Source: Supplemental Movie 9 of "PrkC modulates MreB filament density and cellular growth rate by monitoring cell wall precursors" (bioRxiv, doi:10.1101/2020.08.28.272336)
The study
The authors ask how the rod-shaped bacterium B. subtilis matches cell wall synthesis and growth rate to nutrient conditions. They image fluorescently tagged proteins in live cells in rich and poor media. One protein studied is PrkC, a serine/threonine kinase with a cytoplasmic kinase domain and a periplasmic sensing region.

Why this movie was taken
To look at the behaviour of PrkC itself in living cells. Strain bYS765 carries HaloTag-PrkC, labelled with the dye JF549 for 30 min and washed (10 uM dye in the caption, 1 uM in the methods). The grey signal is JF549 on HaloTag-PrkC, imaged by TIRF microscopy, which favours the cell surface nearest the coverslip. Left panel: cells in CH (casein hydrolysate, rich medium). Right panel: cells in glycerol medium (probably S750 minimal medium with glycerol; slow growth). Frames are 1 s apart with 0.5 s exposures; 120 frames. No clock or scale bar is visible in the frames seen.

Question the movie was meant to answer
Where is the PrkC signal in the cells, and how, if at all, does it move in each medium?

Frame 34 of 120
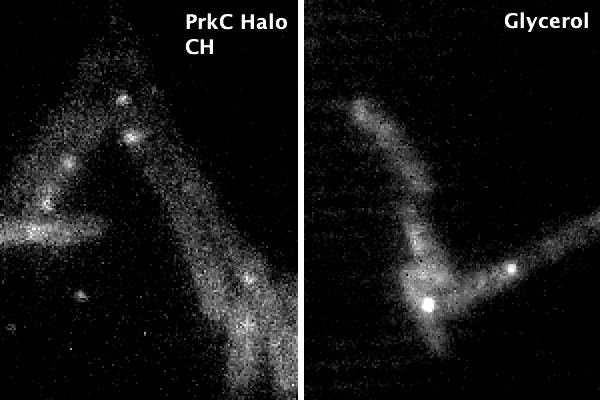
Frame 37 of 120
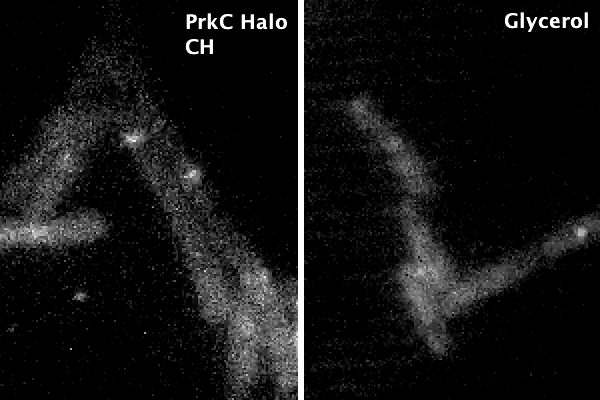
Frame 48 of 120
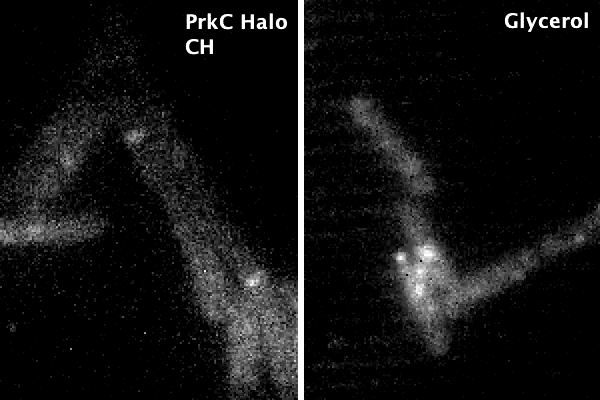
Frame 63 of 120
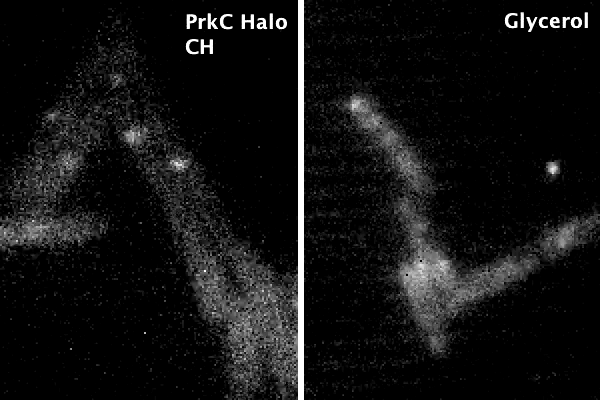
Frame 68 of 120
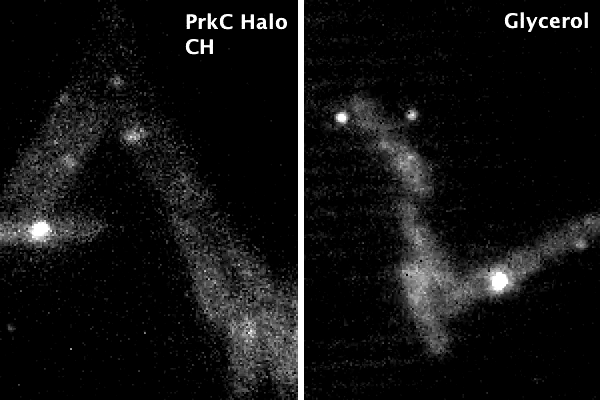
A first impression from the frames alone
Two further recurrent PrkC sites in the same cell that the summary did not list. Seen: foci appear at nearly one position below the midway region in frames 31, 79 and 106-109, and at nearly another farther down in frames 31-34, 48, 71 and 86, with gaps between visits. With the known midway region, one cell would then have several preferred stopping places along its length. Inference: fixed capture zones in the envelope would make successive PrkC molecules stop at the same places. Density of events and the matching of positions by eye could create this by chance.

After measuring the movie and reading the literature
Two proposed kinase stopping sites: neither firmly established
Bright dots of a bacterial signalling kinase return near one place close to a possible cell junction, but its four bright returns are no more than chance allows in one cell, and the second proposed stopping place is a broad zone with scattered and drifting dots.

What cannot be tested comes first: there is no membrane stain, phase image or envelope marker, so neither the cell boundaries nor capture zones can be tested here, and the PrkC data are one movie.

PrkC is a membrane kinase that senses wall precursors. The first reader saw its foci return to two extra places in one cell and suggested fixed capture zones. I measured every transient focus along that outer cell. The foci are real: inverting the signal gives 1 linked hold against 52, and the sample does not drift.

At the upper place 4 of 28 bright holds, or 10 of 51 with weaker ones, fall within about 0.3-0.6 um along the cell. Two visits, frames 10-11 and 20-21, were not in the reader's list. Whether this exceeds chance depends on the cut. Bright holds alone do not (4 against 3.6 expected, p 0.51). All holds do in a 10 px window (8 against 4.8, p<=0.004) and in a 15 px window (p 0.01), but not in a 6 px window (p 0.19), nor when visits must be ten frames apart (p 0.41). With so few visits the bright-hold test is weak: four-visit sites are found 6% of the time. So the upper site is undecided, not disproved.

The lower place fails. Its 6 holds spread over about 1 um and never cluster beyond chance (p 1.0). Foci shift within it: the frame 86 'return' follows a hold about 14 px away until frame 84; linking these to one molecule is inference.

None of 5 other cells or arms in the movie shows an excess, though some have few holds. One of 3 MurJ/Amj cells in SM8 gave p=0.004, so a single low p in one cell is weak evidence for anything special to PrkC.

Just below the upper place the brightness dips in 3 of 3 time thirds and the outline narrows, as where two cells meet. If so, the 'one cell' is two, and the upper place is sub-polar. PrkC is already known at septa and poles. No bright hold lies in the next stretch, s 180-232 (0 of 28), which shows that visibility or geometry shapes the pattern as well.

None of the paper's eight figures shows PrkC localisation; the text reports only diffusion. What would be left as new is repeated brief visits to one patch in one cell. Many cells, longer tracks and a membrane marker would decide it.

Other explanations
(a) Sub-polar or junction-adjacent preference at the upper site, about 25%. For: just below it core intensity dips in 3 of 3 time thirds (55 to 38, 36 to 24, 37 to 21) and the outline narrows, as at a cell-cell junction; PrkC is known at septa and poles. Against: no membrane or phase image; the site is 0.3-0.5 um from the dip, which may instead be poor contact with the glass. Missing test, cannot be run: membrane stain.
(b) One dim, long-lived fluctuating PrkC cluster, about 10%. For: pedestal in event-free frames. Against: similar bumps elsewhere. Missing test: photon-counted raw data.
(c) Fixed envelope capture zones holding successive molecules, about 5%. For: tight upper group, all-hold p. Against: no lower site, no bright-hold excess, no envelope marker to test it.
(d) Noise or compression artefact: rejected for most holds by 52 vs 1, though f20-21 looks streaky. Non-specific dye is visible on the glass in the glycerol panel and cannot be excluded on cells.

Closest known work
Nearest opened: PMC5786024 (passages read). Same: PrkC in B. subtilis prefers septa and poles in exponential growth. Differs: bulk GFP-PrkC localisation, no tracking; here one recurrent spot near a possible junction. Left as new: only the repeated brief visits, in one cell.
PMC11940910 (passages read). Same: slow and fast states, residence times and preferred sites of B. subtilis wall enzymes. Differs: PBPs, pooled over cells.
Not opened: PMC6428115 (abstract opening), M. tuberculosis PknB needs lipid II binding for its localisation; PMC4918944 (opening), SecA/SecY in transient membrane foci.

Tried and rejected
First detector with a low noise floor flooded the glass with false hits; replaced by region-normalised detection. I had treated the weak holds as likely artefact; the inverted-signal control (1 vs 52) rejects that, so I lowered the chance explanation from 75% to 60%. Pair counts: small p (0.002-0.006) at z>6 with a uniform null, 0.05-0.25 for most structured nulls, none for z>8. Drift and repeated frames rejected. The stretch s 180-232 with 0 of 28 bright holds is real as a count (p=0.002, not corrected for being noticed afterwards); I make no biological claim from it.

